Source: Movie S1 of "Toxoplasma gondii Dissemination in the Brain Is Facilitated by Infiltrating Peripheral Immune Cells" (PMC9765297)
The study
The authors implant a glass cranial window in living mice, infect them by intraperitoneal injection with type II T. gondii tachyzoites, and use time-lapse 2-photon microscopy during acute infection to follow parasites, infected cells and host cells in the brain.

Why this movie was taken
It is part of the basic description of individual (singlet) tachyzoites in the brain, here at 9 days postinfection. The mouse carries Tie2::eGFP-claudin-5, a tight junction protein fusion made in endothelial cells, so blood vessels are green; the parasites express tdTomato and are red. Single panel. Volumes were reimaged every 0.5 to 1 min, and the caption gives 18 min in total; the file has only 6 frames, so the exact time per frame is unsure. No clock or scale bar is visible in the two frames seen.

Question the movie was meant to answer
What do individual parasites in the living brain do over time; does their position or shape change and, if so, in what manner?

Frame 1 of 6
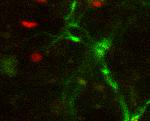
Four tdTomato-expressing bodies, probably tachyzoites, lie in brain tissue that the parasite has already entered by day 9; two are cut off by the field edge. Most sit clear of the small vessels, whose endothelial cells carry eGFP-claudin-5 at the tight junctions that seal the blood-brain barrier. The reporter picks out a branching microvessel as bright junctional stretches and fainter, thin seams. Each seam is only about half as wide as a tachyzoite, finer than most capillaries; in mouse cortex a capillary wall contains one or two tight junctions (PMC10503221), so paired seams probably run along one small vessel. Unlabelled neurons, glia and their processes fill the dark space between, so a parasite that looks alone could be inside a host cell or between cells.

A tachyzoite is a crescent-shaped cell a few micrometres long. In other work, it moves by gliding: actin and myosin beneath its membrane pull surface adhesins rearward, driving it forward, and it uses the same machinery to invade cells. Inside a host cell it usually settles in a vacuole and divides.

The parasites already differ in outline. One, near the thin seams, is drawn out like a tachyzoite lying flat; another nearby is round and dimmer, perhaps seen end-on, or settled in a vacuole. A single frame cannot separate these or show motility. Shifts relative to the fixed vessels, with changes of outline, would reveal active movement.

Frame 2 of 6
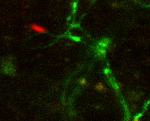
At least one tachyzoite probably moved under its own power. The elongated parasite beside the thin paired seams now lies about two-thirds of a body length closer to them and is tilted, with its long axis pointing toward the junction where the seams meet. The main claudin-5-marked vessels shift by less than a tenth of that length, so bulk sideways tissue movement cannot account for this. Travel roughly along the long axis fits actin-myosin gliding, though a motile host cell could also carry a parasite. With the interval unsure, this is net displacement, not speed, and even identity is inferred: another of the four could have arrived here.

The other three, including the round one, are gone from view. Two were already cut by the field edge, so a shift of less than a body length could have taken them out. The round one may have moved deeper, shallower or sideways; a small change of imaged depth, suggested by the sharper thin seams and by brighter weak spots near the larger vessel, could also hide it. Nothing shows that they died. If the round parasite did leave, a settled vacuole in a stationary cell becomes less likely. The weak spots, visible in both channels, stay put and are probably autofluorescence.

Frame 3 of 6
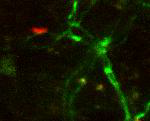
The tachyzoite has almost stopped advancing, so its earlier displacement did not continue as steady travel. It shifts by only about a sixth of its length, and its long axis swings by roughly 15 degrees to lie less tilted while still pointing toward the vessel junction. Its length is about the same, with no sign of rounding up or dividing, though compression makes its exact outline unreliable. The larger vessels keep their course, so whole-tissue rotation is unlikely.

In other work, gliding tachyzoites move in bursts with pauses and turn along corkscrew paths in three-dimensional matrices (PMC3906025). A pause with a small reorientation would fit that, but so would passive pivoting, slight tilt out of the imaged plane, or movement within a host cell.

The faint claudin-5-marked seams change again, probably through small depth drift, and one now runs near the parasite; contact cannot be established. The other three parasites remain unseen, making a momentary lapse in detection less likely, but not showing where they went.

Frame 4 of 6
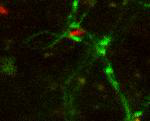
The tachyzoite has probably resumed travelling after its pause. An elongated parasite of similar length now lies at the vessel junction, about two and a half body lengths from the previous position, while the claudin-5-marked vessels barely move sideways. The path nearly matches the long axis seen before. Pause and then advance along the body axis fit bursts of actin-myosin gliding, though carriage by a motile host cell remains possible.

Identity is uncertain: a second tdTomato-positive parasite has appeared at the field edge, roughly as far from the old position. Either could be the original, or have come from another depth or outside the field. The imaged depth probably shifted too, since the fixed autofluorescent spots dim by about half while the vessels stay bright, so a parasite may have been brought into view rather than travelled there. Gliding could still cover the gap easily: in gel, tachyzoites average about 0.6 micrometres per second (PMC3906025), roughly a body length every ten seconds.

The junctional parasite sits in the dark opening between two bright claudin-5 stretches and partly overlaps one. It could be in the lumen, in an endothelial cell or just outside the vessel; overlap does not show barrier crossing.

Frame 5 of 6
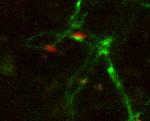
One tachyzoite stays at the vessel junction while another has appeared on one of the thin seams, so parasites in the same small volume probably behave differently. The junctional parasite is not quite still: it swings by about 15 degrees, looks slightly shorter, and shifts about a fifth of a body length toward one claudin-5 stretch, which sideways vessel drift does not explain. That small adjustment may be slow turning, tilt or a depth change. Staying put suggests it is lodged, adherent or inside a vessel-associated cell; a free parasite in flowing blood would probably be swept away. Its greater overlap with the junctional stretch is too slight to show entry or crossing.

The parasite at the field edge has gone. It may be the newcomer, about four body lengths away and roughly along its earlier long axis, although that axis was judged from a body cut by the edge. At the average gliding speed measured in gel, about 0.6 micrometres per second (PMC3906025), that distance would take roughly a minute, longer on a curved path. Alternatively, the newcomer rose from another depth, or is the earlier tachyzoite from this neighbourhood, briefly lost from view. That last possibility weakens my frame 4 reading that it travelled to the junction.

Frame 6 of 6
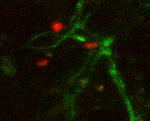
The tachyzoite at the vessel junction has probably moved on, so its hold there was temporary, and frame 5's suggestion that it was lodged is weakened. A parasite of similar length now lies about one body length away, toward the larger vessel, with its axis slightly turned. The junctional claudin-5 stretch it overlapped looks intact, although small barrier changes would not be resolved.

The parasite on the thin seam has probably also moved, about one and a half body lengths and off the seam, with its axis swung by nearly 40 degrees. The two inferred paths diverge while the vessels shift only slightly sideways, which argues against tissue drift and fits independent movement. Neither path follows the axis its parasite had before, so each must have turned on the way, been carried by a motile host cell, or been replaced by another parasite. The claudin-5 signal of the larger vessels also falls by about a fifth to a half, probably from a change of depth, which makes replacement plausible.

A third, round, bright parasite has appeared. It may be a tachyzoite seen end-on after rising from another depth, or one in a vacuole; it could also be one of the earlier pair. If these identities hold, singlets reposition in starts and pauses, changing orientation and apparent outline; none visibly divides or crosses a vessel.

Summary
Tachyzoites are crescent-shaped cells that, in other work, glide using actin and myosin beneath their membrane. Here tdTomato-positive singlets change position within a small brain volume at day 9, among small vessels whose endothelial tight junctions carry eGFP-claudin-5. The caption gives 18 min; even spacing would put frames about 3.6 min apart, but six consecutive volumes at 0.5 to 1 min would span only 2.5 to 5 min, so the order is safer than the times below, which assume even spacing.

Four parasites are present at the start, two of them cut by the field edge. By frame 2 (about 4 min) only one remains in view, apparently nearer a pair of thin junctional seams. It nearly stops and pivots in frame 3 (7 min). In frame 4 (11 min) a parasite lies at the vessel junction, perhaps the same one, and another is at the field edge. The junctional parasite stays through frame 5 (14 min), pivoting slightly, while another appears on a thin seam. By frame 6 (18 min) both have probably moved and a round third parasite has appeared. The vessels drift only slightly sideways, but the imaged depth varies. No division or vessel crossing is seen.

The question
The movie answers the question partly. Singlets are not all stationary: parasite positions change far more than vessel positions, most clearly between frames 1 and 2, 3 and 4, and 5 and 6. The manner is less certain. Frames 2 to 3 and 4 to 5 suggest near-pauses with small pivots of about 15 degrees, so movement looks intermittent, with changes of direction. Sparse frames leave every link between positions inferred: at the roughly 0.6 micrometres per second measured in gel (PMC3906025), a tachyzoite could travel several body lengths between any two frames. The first two large displacements follow the body axis roughly; those into frame 6 do not. Most parasites stay elongated, with modest differences in apparent length; the round ones in frames 1 and 6 could be end-on, so true shape change is not shown. The movie cannot separate gliding by free parasites from carriage inside motile host cells; infected cells filmed in the same study can move about one cell diameter per minute, so carriage is a real alternative. It gives no reliable speeds.

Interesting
1. The parasite at the vessel junction stays beside one claudin-5 stretch in frames 4 and 5, with only a small shift and pivot, then is probably gone from it in frame 6. Vessel surfaces or basement membrane may offer temporary adhesion. Confidence is low, with one case. Label the lumen and basement membrane, then compare dwell times near and away from vessels.

2. The claudin-5 stretch on the junction's other side is a distinct bar in frame 4 but about a third dimmer and diffuse in frames 5 and 6, while the one touching the parasite persists. In frame 5 the neighbouring vessels hold their signal, so local junction remodelling is possible; but this stretch was equally dim in frame 1, and other vessels dim in frame 6, so depth drift is likelier. Confidence is very low. Image full stacks with a leakage tracer, including uninfected vessels.

3. Parasites in view number four, one, one, two, two and three, so they probably enter and leave the imaged depth or field often. I am moderately confident of the turnover, less so that it is active movement, because fixed autofluorescent spots vary about twofold in brightness as depth shifts. Track deeper, faster volumes with host cells labelled, and compare motility-deficient parasites.

